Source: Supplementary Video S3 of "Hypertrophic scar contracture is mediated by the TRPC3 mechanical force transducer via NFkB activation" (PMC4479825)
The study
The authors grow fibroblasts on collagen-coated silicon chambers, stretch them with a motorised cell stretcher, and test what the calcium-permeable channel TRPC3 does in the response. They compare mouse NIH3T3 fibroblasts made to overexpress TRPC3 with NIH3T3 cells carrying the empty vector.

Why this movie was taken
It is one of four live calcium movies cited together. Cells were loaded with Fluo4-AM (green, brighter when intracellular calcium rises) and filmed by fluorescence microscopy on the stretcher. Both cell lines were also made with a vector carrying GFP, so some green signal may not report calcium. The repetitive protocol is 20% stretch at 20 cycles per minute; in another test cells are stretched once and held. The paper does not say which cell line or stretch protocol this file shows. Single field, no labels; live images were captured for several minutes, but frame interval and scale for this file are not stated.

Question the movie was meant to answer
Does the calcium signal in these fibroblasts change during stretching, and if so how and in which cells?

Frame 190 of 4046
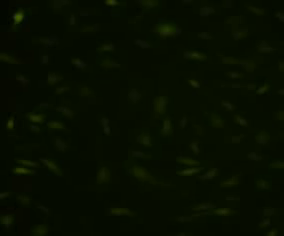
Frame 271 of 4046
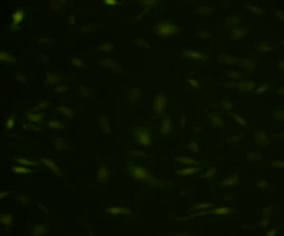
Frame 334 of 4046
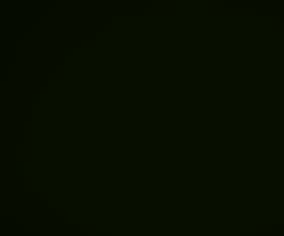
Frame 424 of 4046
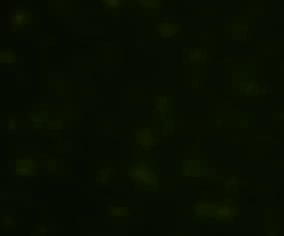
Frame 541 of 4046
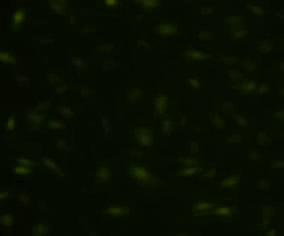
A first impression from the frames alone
Cells under the same repeated load switch on one by one, with delays spread over tens of cycles. Some fibroblasts raise Fluo-4 after about two excursions. The cell beside the elongated pair stays at baseline for more than 600 frames, and the compact cell until about 870. Channels gated directly by tension should respond within the first loads, unless strain or threshold differs greatly between cells. Delays this wide fit either a slowly accumulating intermediate (diacylglycerol, store filling, channel insertion) or a small, memoryless chance of triggering at each stretch. The distribution of onset cycles could separate these: geometric waiting times for chance triggering, a peaked distribution for accumulation. The late onsets are seen in the frames; the mechanism is inference.

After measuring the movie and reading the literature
Stretched cells raise calcium after very different delays
In one film of repeatedly stretched TRPC3-rich fibroblasts, 17 of the 20 cells whose calcium signal doubled abruptly did so within six stretches and only 3 waited 10 to 45, while many others brightened slowly; the cause of the delays is untested.

What could not be tested comes first. These movies contain no channel or phospholipase C block, no calcium-free medium, no per-cell strain or TRPC3 level, and no long unstretched film. The proposed choice between accumulation and chance therefore cannot be settled, and my one statistical test against chance proved fragile.

The staggered onsets themselves are seen. In Video S3 cells leave focus with each stretch and return at rest; I compared only 63 rested, in-focus views. The rounded and long-tailed cells rise after the second stretch. The cell beside the elongated pair stays near 15-18 until frame 603 and doubles by 673-736. The compact left cell steps up from frame 869, after already creeping up by about 40%. When late cells step 1.5-2.7 fold, their nearest neighbours stay within about 20%, so focus or lamp changes do not explain it.

Of 71 measurable cells 57 respond, at a median of cycle 8. But 'one by one over tens of cycles' is too strong: 20 of 71 at least double abruptly, 17 of those by cycle 6 and only three later, at 10, 18 and 45. About half of responders ramp rather than switch.

By the supplement's list S3 is the second TRPC3 cyclic movie. The first, S2, also has widely spread onsets in 125 of 136 cells, nearly all as ramps. Empty-vector S1 is flat apart from debris, though artificial steps were recovered in only 58 of 108 cells. In held S4, 0 of 181 cells doubled abruptly, against 16 of 71 in S3 over the same number of frames; at 1.5-fold S4 does show three. Abrupt doubling thus goes with cyclic stretch in this field, while some rare late steps could be spontaneous.

One shared chance per stretch is disfavoured for the abrupt cells at p=0.002, but dropping the single latest cell gives p=0.20. Unequal sensitivity feeding a cumulative response remains my preferred reading, at about even odds: later cells rise more slowly and less, S2 climbs progressively, and one cell keeps rising during rest. No measured cell property predicted the delay.

The paper reports a field-level rise that 'intensified with each stretch', shown as stills; Fig. S2 plots averaged ATP responses only. Indirect, slow TRPC3 activation by stretch is described in heart muscle, and staggered mechanical calcium onsets in bladder cells. What is new is the per-cell timing, in one field: a new case of a known kind.

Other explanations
1. Memoryless chance per stretch, one rate for all cells: about 20%. For 20 abrupt doublers CV 1.61, p=0.002 against it, BUT this rests on one cell: dropping the cycle-45 cell gives CV 0.95, p=0.20, and with a 2.5-fold criterion p=0.31. The shortage at cycle 1 (1 of 20) is not significant (p=0.14). Pooled onsets are fitted equally by an exponential (gamma shape 0.99), but mix ramps with steps. Against: the many ramps, and the peaked S2 onsets.
2. Spontaneous or hold-independent transients cause the late tail: about 15%. Against: 0/181 abrupt doublings in held S4 versus 16/71 in S3 over the same number of file frames (injected steps found in 180/181). For: at 1.5-fold S4 does have 3/181 abrupt rises (x1.5-1.6), and late abrupt cells in S3 are few (1/71 at 2-fold after frame 450 in that window; 3/71 over the movie). S4 cells start already brightened and playback rates may differ. Several slow doublings also occur in S4.
3. Local strain differences: about 10%. Unmappable, the stretched state is out of focus. Weak x trend (rho 0.29, p=0.03 uncorrected).
4. Paracrine wave: about 3%; Moran's I 0.12, p=0.09.
5. Focus, compression, debris: about 2% for sharp onsets; they do produce single-plateau spikes (cells 18, 33, 48) and may shape some ramps.

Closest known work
Nearest: PMC4479825 (source, opened): same movie; reports the progressive field-level rise. Left as new: per-cell onset cycles and their spread, in one field.
PMC12838967 (opened in part, TRPC3/6 review): sustained stretch of heart muscle gives a gradual calcium rise over minutes that needs TRPC3, activated through AT1R-PLC rather than sensing stretch directly. Same idea of slow, indirect recruitment; differs in cell type, held stretch, no onset distribution seen.
PMC7432121 (opened in part): bladder interstitial cells, neighbours of a poked cell respond after delays that grow with distance. Same: staggered onsets after mechanical stimulation; differs: wave, single stimulus.
PMC7323988 (opened, no useful passage). PMC6518742, PMC9343793, PMC8303625 (abstracts only): cyclic stretch and mechanosensitive channels, no per-cell onset cycles in the abstracts.

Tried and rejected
My first reading, that one shared memoryless chance is rejected (p=0.002), is withdrawn: it does not survive leaving out the latest cell. First registration of S1 and S2 failed because the fields drift; redone sequentially, dropping the first two S2 plateaus. Geometric, cure-geometric and gamma fits to pooled onsets do not discriminate. Null predictors of delay: baseline brightness, area, aspect, angle; spatial clustering p=0.09. Late S3 steps listed at 1.5-fold over the movie are only 4/71. The cycle-17/18 onset follows an unusually long interval (119 frames), so time and stretch number cannot be separated there. The loose detector flagged 23/181 slow rises in S4 (0.35-fold and up). Playback rate is unknown and cycle length differs (S2 about 150 frames, S3 about 63), so delays are in cycles. Ten literature queries only.

